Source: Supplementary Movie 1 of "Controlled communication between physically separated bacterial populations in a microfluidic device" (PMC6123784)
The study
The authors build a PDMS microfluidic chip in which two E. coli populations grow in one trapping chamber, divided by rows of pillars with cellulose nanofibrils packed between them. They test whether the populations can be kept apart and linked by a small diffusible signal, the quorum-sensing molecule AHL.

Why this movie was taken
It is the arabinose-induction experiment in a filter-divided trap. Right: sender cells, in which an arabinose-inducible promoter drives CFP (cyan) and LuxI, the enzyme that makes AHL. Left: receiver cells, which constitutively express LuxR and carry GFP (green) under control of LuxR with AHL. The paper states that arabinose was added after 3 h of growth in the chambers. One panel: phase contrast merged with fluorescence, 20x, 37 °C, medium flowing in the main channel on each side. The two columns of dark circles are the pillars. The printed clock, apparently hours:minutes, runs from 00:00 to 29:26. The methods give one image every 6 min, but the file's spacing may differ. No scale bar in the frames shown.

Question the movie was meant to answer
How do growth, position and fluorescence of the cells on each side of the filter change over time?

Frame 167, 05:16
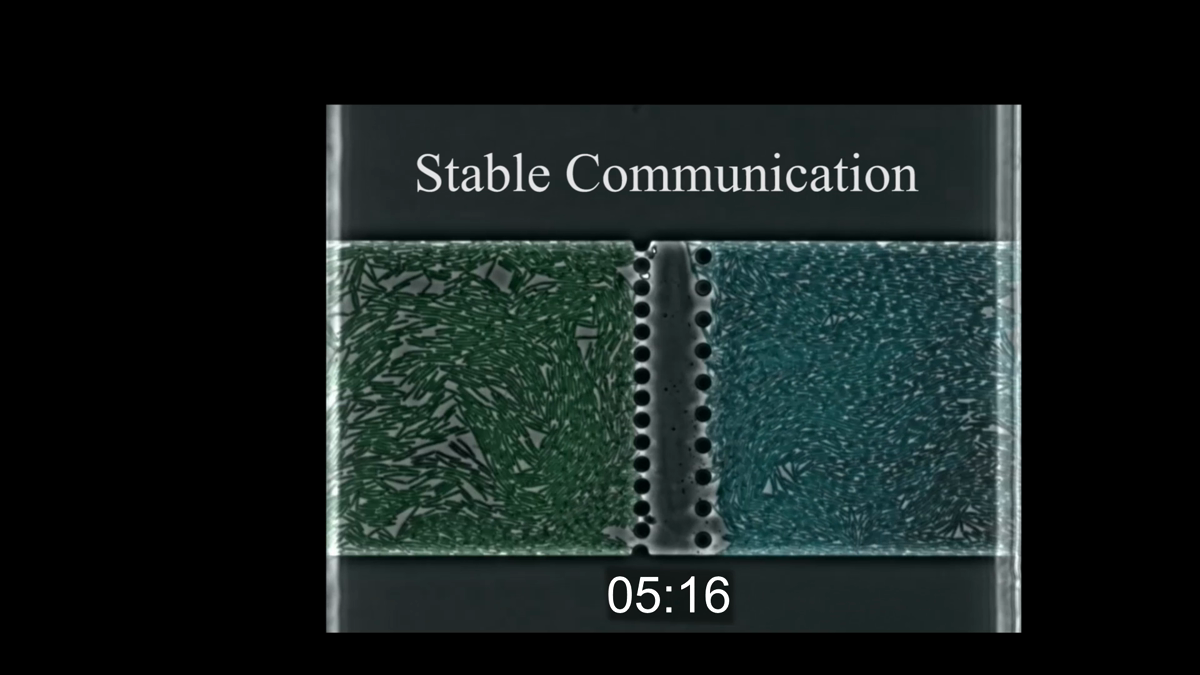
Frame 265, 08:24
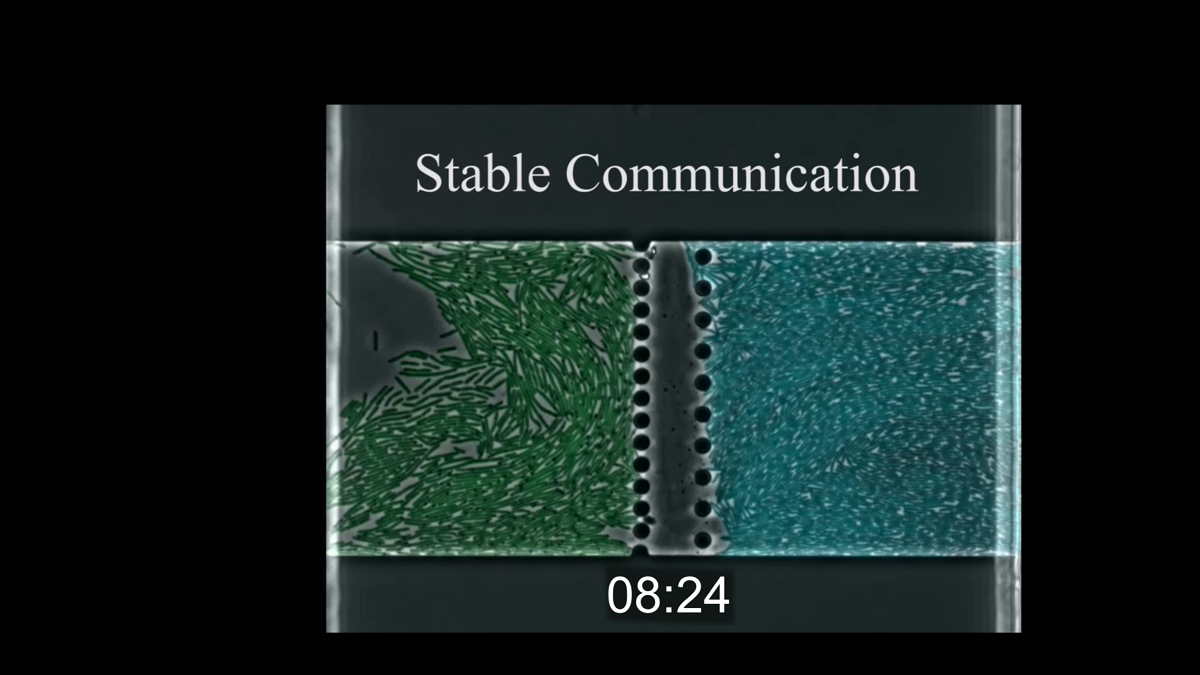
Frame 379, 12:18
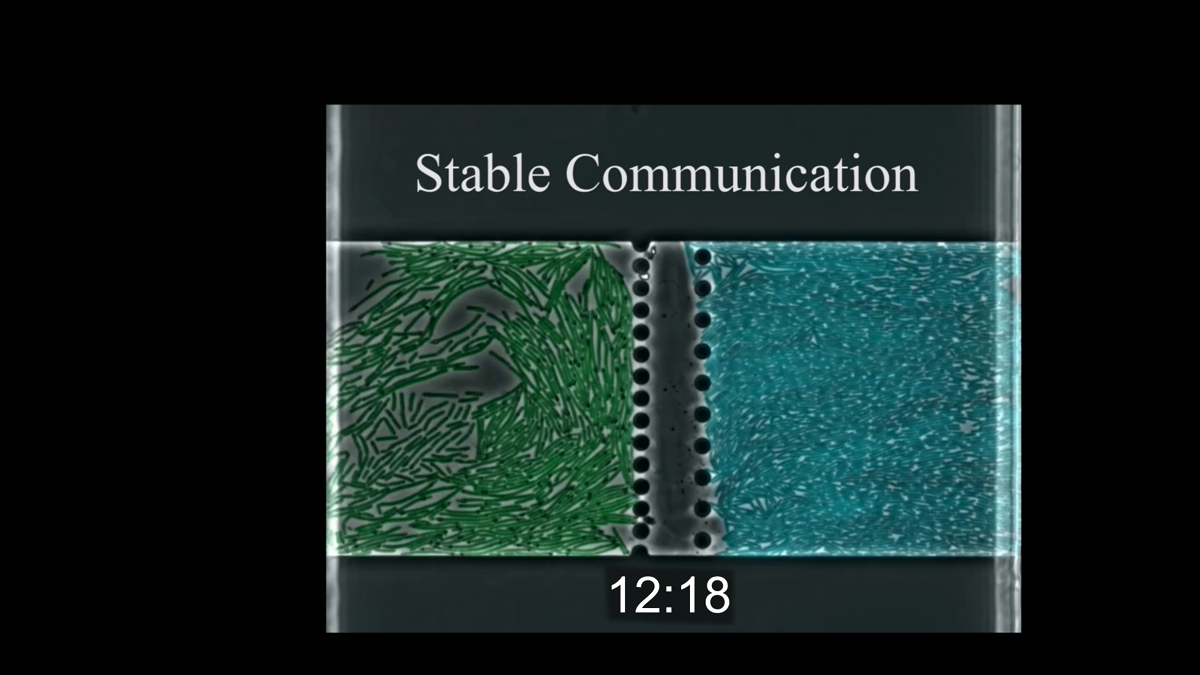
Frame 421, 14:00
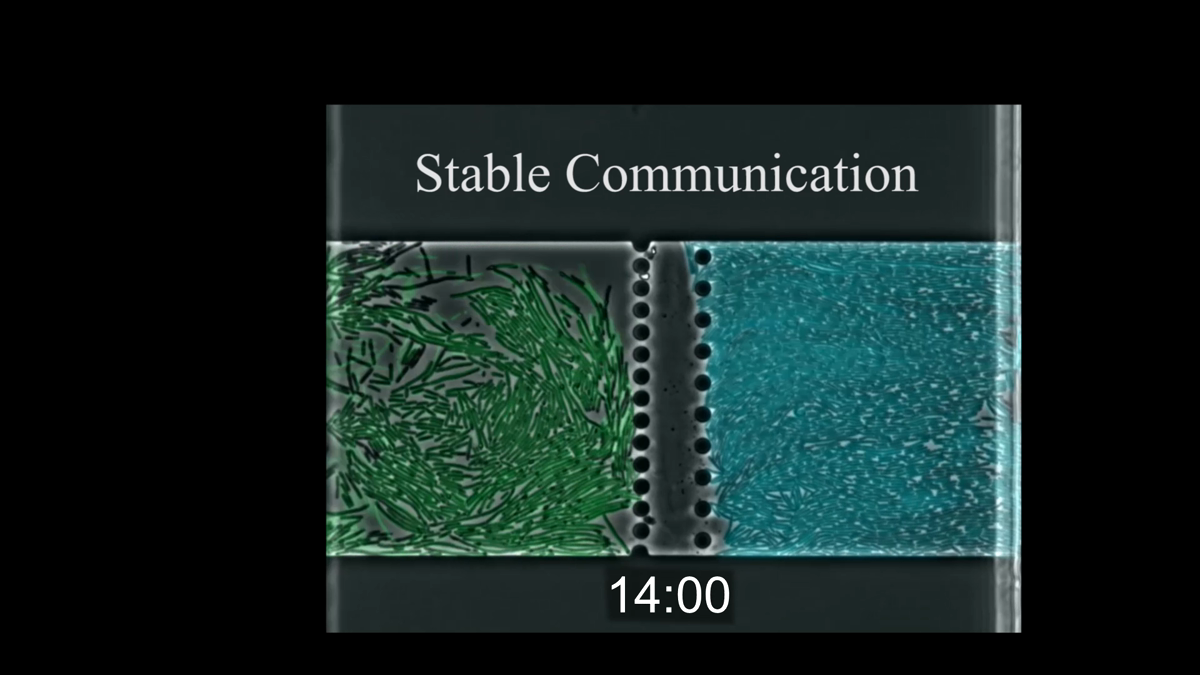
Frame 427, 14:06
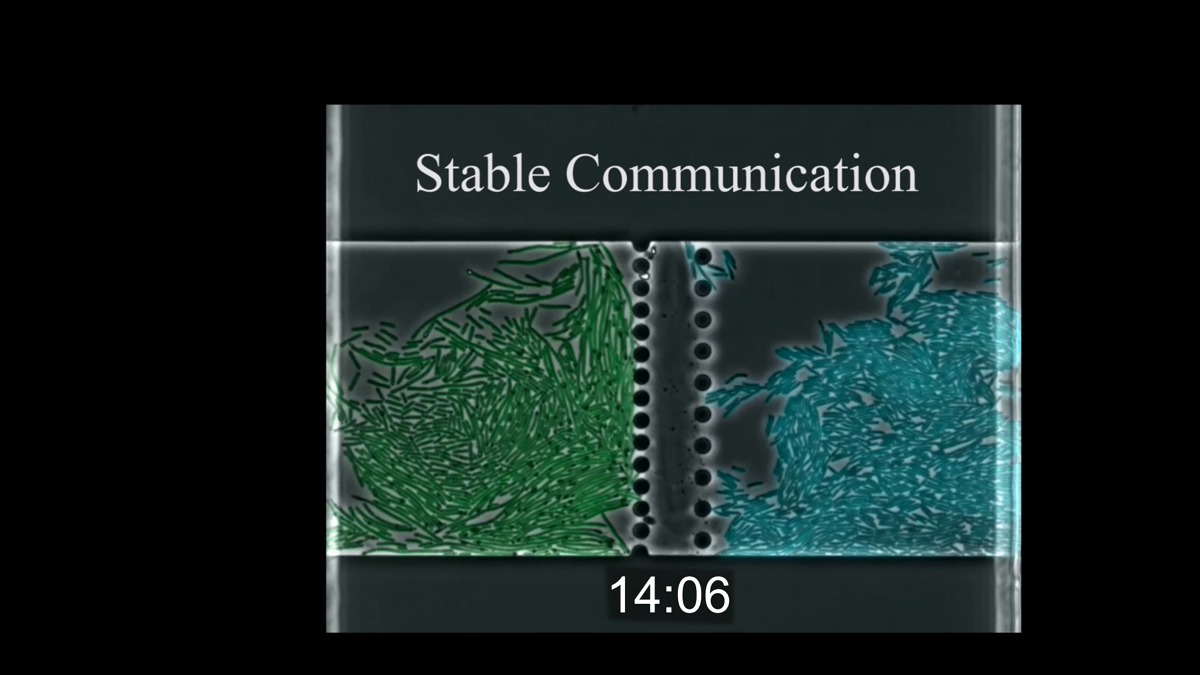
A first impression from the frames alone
Jolts repeatedly open the upper filter end, suggesting a preferred fluid path through the filter. Receivers peel away from the upper filter corner in separate disturbances (about 06:22, 10:00, 14:00 and 19:10). When the direction reverses at 14:06, senders are cleared from most of the upper filter. Most jolts point toward the receiver channel and open gaps on the sender-channel-facing side of both layers. Growth cannot easily move both layers the same way within one image. The recurring site suggests lower hydraulic resistance at the upper filter, and the direction suggests a bias from sender side to receiver side. If so, AHL could be partly carried by flow, so the link would not be purely diffusive. The shared shifts are seen; the leak path and AHL transport are inferred.

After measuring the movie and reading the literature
Sudden jolts shift bacteria beside a cellulose filter
In one 17-hour recording, bacteria beside a cellulose filter were jolted sideways five times and then strongly back once, probably by brief pressure differences pushing a little liquid through the filter, but the cell-to-cell signal had crossed about two hours before the first detected jolt.

Two E. coli populations share a shallow trap split by a cellulose filter. The first reader saw the layers jolt together, reopening gaps at the filter's upper end, and proposed a leak that might carry the signal AHL. The test that would decide this, dye and logged pressure in a cell-free chip, cannot be run from a film. The cause below is therefore inferred, from one trap.

The clock shows video seconds and frames. With about 172 images at 6 min, the film spans about 17 h and '14:06' is about 8.1 h.

The jolts are real: pillars move under 1 px between images. Relative to their growth, senders shift toward the filter in five of five leftward jolts, each outside the range of 98 ordinary intervals. Upper receivers leave the filter in the same intervals: the top of their filter face opens in three of five, and they are displaced in the other two. The picture is not uniform. Lower receivers do not follow in four of five, raw sender motion is backward in only one of five, and gaps on the sender-channel side exceed ordinary variation in one of five. At the one clear reversal, the receiver gap closes and senders are cleared from about three quarters of the filter height, not only its upper end. Movie 2 shows no jolt (0 of 1).

Liquid briefly crossing the trap explains the paired responses best (about 0.6), and the authors state that the filter passes liquid. Separate disturbances on each side remain a serious rival (0.25).

An easier path at the upper end is possible (0.4). The cellulose is thinner there, and a loosely packed filter in Supplementary Fig. 4a was breached there. But receivers were already loose in that region, and sender shift is graded with height in only three of five jolts.

AHL transport by these jolts is unlikely (0.05). GFP rises near images 15-20, before the first detected jolt at image 38; it is nearly even along the filter and shows no clear step after jolts, though I ran no formal null. AHL is estimated to diffuse across the filter in one second. A steady trickle is untested.

The passages read do not describe the jolts, but Fig. 2c probably plots the main one: CFP drops at about 8.1 h by a similar fraction. The match is imperfect, since the figure's fluorescence starts rising earlier than the film's. What is new is modest: a dip in a published curve is probably cells being swept away. It is device behaviour, not new biology.

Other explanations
1. Separate disturbances in each channel or within each layer, without flow through the filter: about 0.25. For: lower receivers do not follow in 4 of 5 jolts; the receiver void is only about 0.5 pL (my estimate), so liquid could return between cells. Against: same-interval response of both layers; paired closing and opening at the reversal (1 of 1).

2. Roof flexing or chip contact: about 0.08. Expected (inferred, untested) to act as mirror images about the filter; upper receivers and senders instead respond in the same direction.

3. Growth pause or uneven image interval as sole cause: about 0.05. For: sender shift scales with distance from the filter and raw motion stays outward in 4 of 5. Against: 0 to 86% face opening in one interval; backward motion at 777-783.

4. Stage, focus or splice artefact: about 0.02. Pillars fixed; gaps persist and refill over later images.

5. On the upper-end question alone: loose upper receivers rather than low filter resistance, about 0.6; not separable in this film.

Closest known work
Nearest opened: PMC6123784 (source). Same device; says the filter passes liquid and plots a matching CFP drop. Left as new: identifying that drop with a cell-clearing jolt, and the same-interval response of both layers.
PMC11774591 (opened in passages): theory of convection against diffusion in microfluidic cell constructs, taking permeating convection as negligible; no bacteria, filter or jolts.
Abstract only, not opened: PMC7231304 (unstable syringe-pump flow), PMC8289190 (hydrogel 'flow-free' gradients), PMC7500354 (advected quorum signals, model), PMC13209281 (perfusion through porous barriers between chambers by design).
No paper found reporting this in this kind of trap; seven searches of titles and abstracts only.

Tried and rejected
- Clock as hours:minutes: rejected.
- Stage jump: rejected.
- 255-265 and 545-555 as counted jolts: set aside as partly double-image intervals; a real channel-side receiver gap appears by frame 265.
- Cellulose edge moving with jolts: about 1 px, except about 4 px at one height at 789, confounded by adjacent cells.
- Receiver displacement vectors at 199, 297 and 415: too few upper matches (0-1 blocks), so void maps were used; hence receiver evidence mixes two measures.
- Second reversal at 783-789: senders move outward (+23 px), but no upper face opening measured; not claimed.
- Top-to-bottom GFP onset difference: none clear.
- Void detector misses small openings in dense layers (577-585).
- Movie 2 script failed once for memory, repeated.

